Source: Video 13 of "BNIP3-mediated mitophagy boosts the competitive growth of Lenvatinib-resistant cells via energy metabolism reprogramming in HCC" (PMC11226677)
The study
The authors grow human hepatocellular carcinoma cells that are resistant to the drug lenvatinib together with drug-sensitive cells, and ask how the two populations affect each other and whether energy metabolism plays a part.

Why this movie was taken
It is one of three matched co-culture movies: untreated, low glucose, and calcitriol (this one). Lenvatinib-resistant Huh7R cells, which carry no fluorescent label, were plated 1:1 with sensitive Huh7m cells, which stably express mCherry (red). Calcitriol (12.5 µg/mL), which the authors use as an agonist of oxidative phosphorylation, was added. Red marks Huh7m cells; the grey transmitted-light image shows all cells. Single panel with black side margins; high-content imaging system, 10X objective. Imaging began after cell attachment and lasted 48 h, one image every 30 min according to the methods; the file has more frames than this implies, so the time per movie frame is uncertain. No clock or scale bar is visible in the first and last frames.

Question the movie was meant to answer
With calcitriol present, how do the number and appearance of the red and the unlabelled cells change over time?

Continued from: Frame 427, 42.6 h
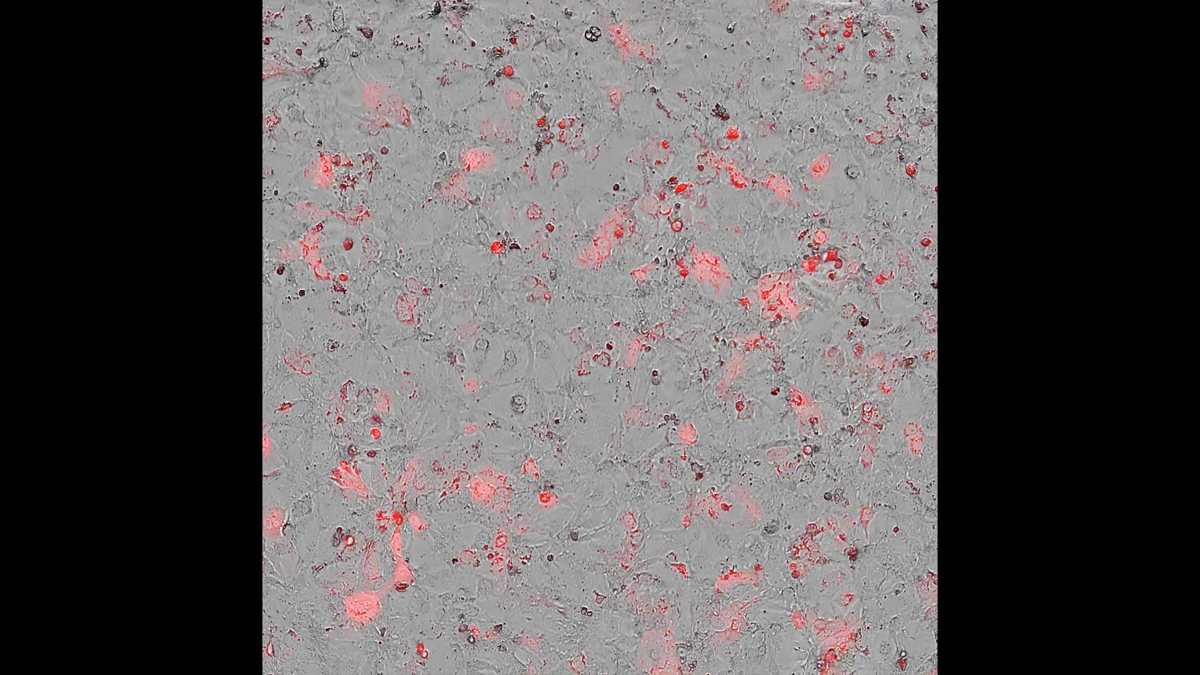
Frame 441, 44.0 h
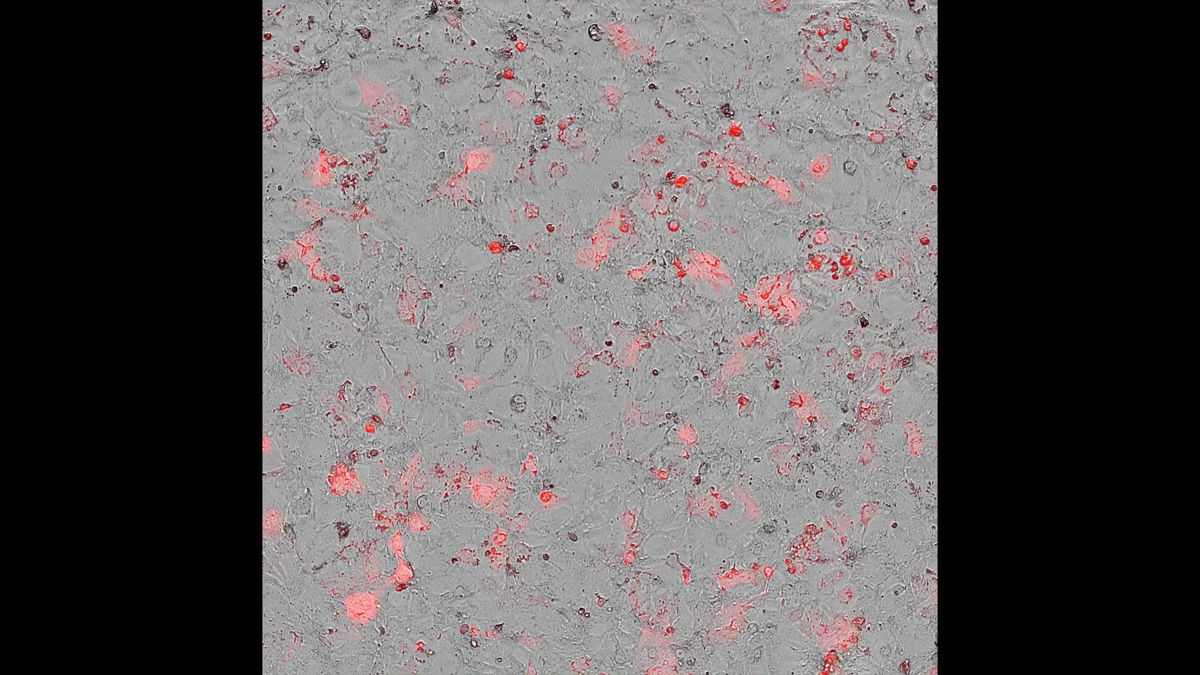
Huh7m cells at lower left keep failing in different ways. The compact Huh7m body at the meeting point of several cells becomes lobed by 43.1 h and breaks into small mCherry-positive pieces by 43.8 h, most consistent with apoptotic fragmentation. Just above it, a fan-shaped Huh7m cell draws in its long edges to become a compact, lumpy mass by 43.8 h, probably as contraction outpulls its peripheral adhesions; it has not detached, so death is not yet certain. A bright-centred Huh7m body nearby is gone by 43.1 h, while its dark neighbour persists as a granular clump.

At lower right, the end of a spread Huh7m cell now carries a round body with a thin tail, either a contracting cell or one on its last attachment. The neighbouring broad Huh7m cell at lower left stays anchored, and the spread unlabelled cells left of centre, probably Huh7R, keep their shape. No convincing division appears, but cell loss among unlabelled cells remains hard to count, so selective killing is unproven.

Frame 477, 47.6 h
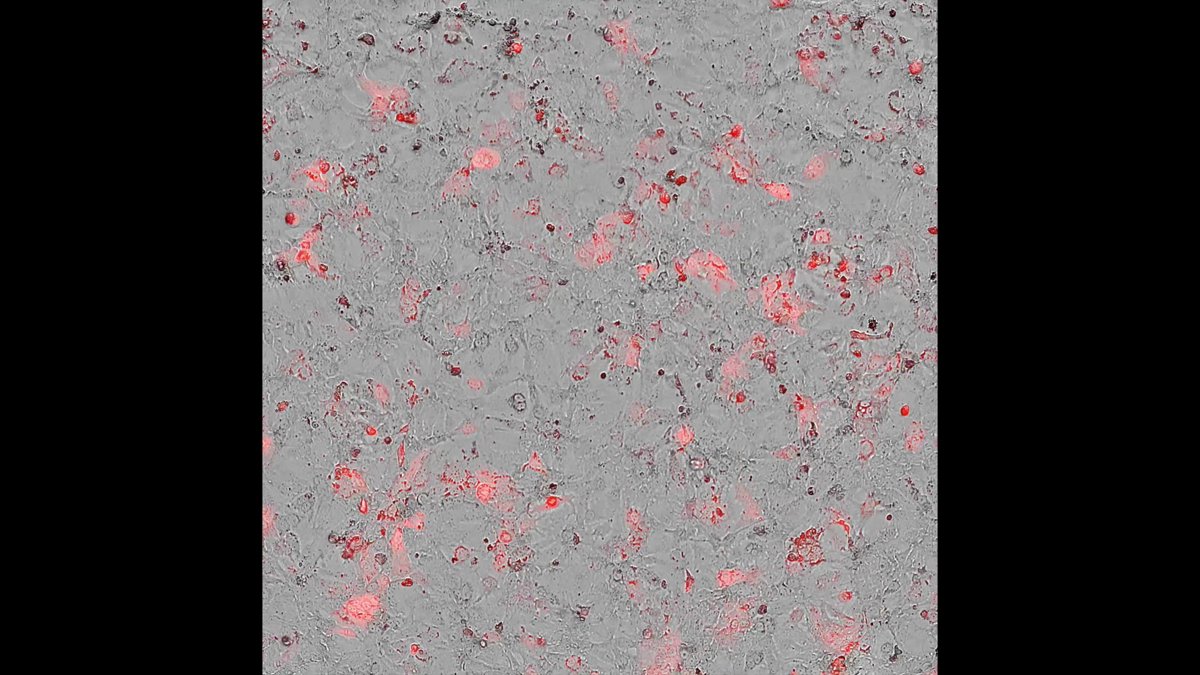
Huh7m cells are failing along several routes, while many broad ones remain anchored. The tethered round body at lower right is gone by 44.6 h, which supports a last attachment giving way. Left of centre, a bright, compact Huh7m body vanishes by 45.2 h. Small dark pieces lie near its site by 47.6 h, suggesting detachment or apoptotic breakup.

Not all contraction ends in loss. The lumpy Huh7m mass at lower left opens into a paler, flatter cell by 47.6 h, so its retraction was partly reversible. Below it, the elongated Huh7m cell thins and broadens as its compact lower end leaves or flattens. Above the right-hand island, a Huh7m cell becomes a bright ball by 45.8 h and shrinks by 47.6 h without a clear daughter pair; mitosis is possible, but stress or death fits as well.

Unlabelled cells left of centre, probably Huh7R, stay spread. Both populations therefore survive near the end with calcitriol, and selective killing remains unproven without counts or the untreated movie.

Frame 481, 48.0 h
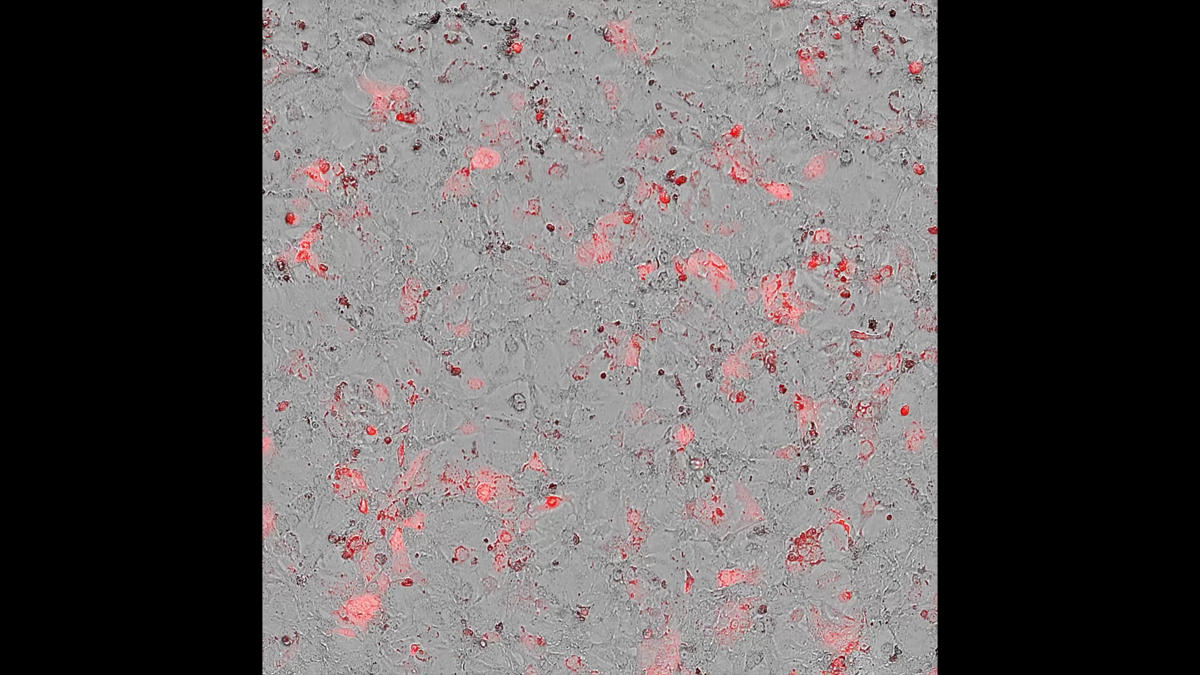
Neither population visibly changes over this last stretch. The broad Huh7m cells, the compact mCherry-bright bodies and the spread unlabelled cells, probably mostly Huh7R, keep their outlines and neighbours, and even loose-looking dark bodies stay put. As at the start, such stillness fits a repeated image better than a real halt in the cells.

The culture therefore ends as a mixed, nearly continuous layer. Many Huh7m cells remain anchored with mCherry inside, so their membranes are probably still intact, while round and granular bodies among them suggest continuing death or weak adhesion. Flat unlabelled cells cover much of the remaining substrate, but their thin edges hide both their number and their losses.

Over the movie, Huh7m cells divided as well as died with calcitriol present. Whether calcitriol shifted the balance, through oxidative phosphorylation, the vitamin D receptor or toxicity, needs counts and the untreated movie.

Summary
Two versions of one liver cancer line share a dish, where each population's size depends on division, adhesion and death. Calcitriol is meant to raise oxidative phosphorylation, but at this dose vitamin D receptor signalling or toxicity could also act, and the movie measures none of these.

Both populations start as loose islands. Huh7m cells divide from 1.6 h, and two very large ones attempt multipolar division at 4.1 and 11.1 h. By about 6 h many unlabelled cells, mostly Huh7R, spread into thin sheets. From about 10 to 21 h both lines divide and lose cells. At 21.4–21.6 h the culture jumps to a nearly continuous sheet; the untreated and low-glucose co-cultures jump at the same point, so some hours are probably missing and calcitriol is not the cause. Huh7m division remains convincing until about 30 h, with a probable one at 31.2 h. After 36 h I saw no convincing division. Many compact Huh7m cells then detach or fragment, most visibly at 40–46 h, while broad ones contract, sometimes respread and mostly hold on. Unlabelled cells probably die too. The dish ends mixed, with scattered dark debris.

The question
The movie answers this partly. Unlabelled cells change from scattered islands (0.0 h) to a thin, nearly continuous layer (23.5–48.0 h). Their coverage rises clearly, but spreading contributes and dim Huh7m cells may be included, so their number is uncertain. Huh7m cells change from many discrete polygonal, spindle-shaped or round cells (0.0, 13.6 h) to broader patches among compact and granular bodies (23.5, 36.0, 48.0 h). Their mCherry area rises from 10% to 12% of the field by 10 h and is back at 10% by 21 h; after the jump it creeps from 15% to 16.5%. Conspicuous late losses therefore did not shrink the labelled area, though spreading can hide lost cells. In the co-culture without added treatment (Video 11, probably the match), it rises from 16% to 19% before the jump and falls from 26% to 23.5% after it. With one field each and unequal starts, this shows no selective Huh7m collapse under calcitriol and cannot show protection. Cell counts across replicates are needed.

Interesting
Very large Huh7m cells divide abnormally yet persist. One at lower left rounds up at 3.1 h, forms four lobes at 4.1 h, flattens again as one cell and stays anchored to 48.0 h. Multipolar division without cytokinesis, known in polyploid giant cancer cells (PMC9957731), would explain this. I am confident of the lobes and the survival, less of the cause. Live DNA and spindle labels would test it.

Huh7m contraction is often reversible. The lobed cell reopens by 36.0 h and narrows again, and another flattens by 47.6 h. Fluctuating actomyosin tension or adhesion could explain this. I am fairly sure of the shape changes. Live actin and paxillin imaging, with and without a ROCK inhibitor, would test the mechanism.

Several Huh7m cells look granular around the nucleus later on (23.5–48.0 h). mCherry keeps fluorescing in lysosomes (PMC3931630), so the grains could mark autophagy or engulfed debris. I am unsure, because dark granules overlapping diffuse mCherry could look similar. Lysosomal and LC3 markers would test autophagy; differently labelled dying cells would test uptake.

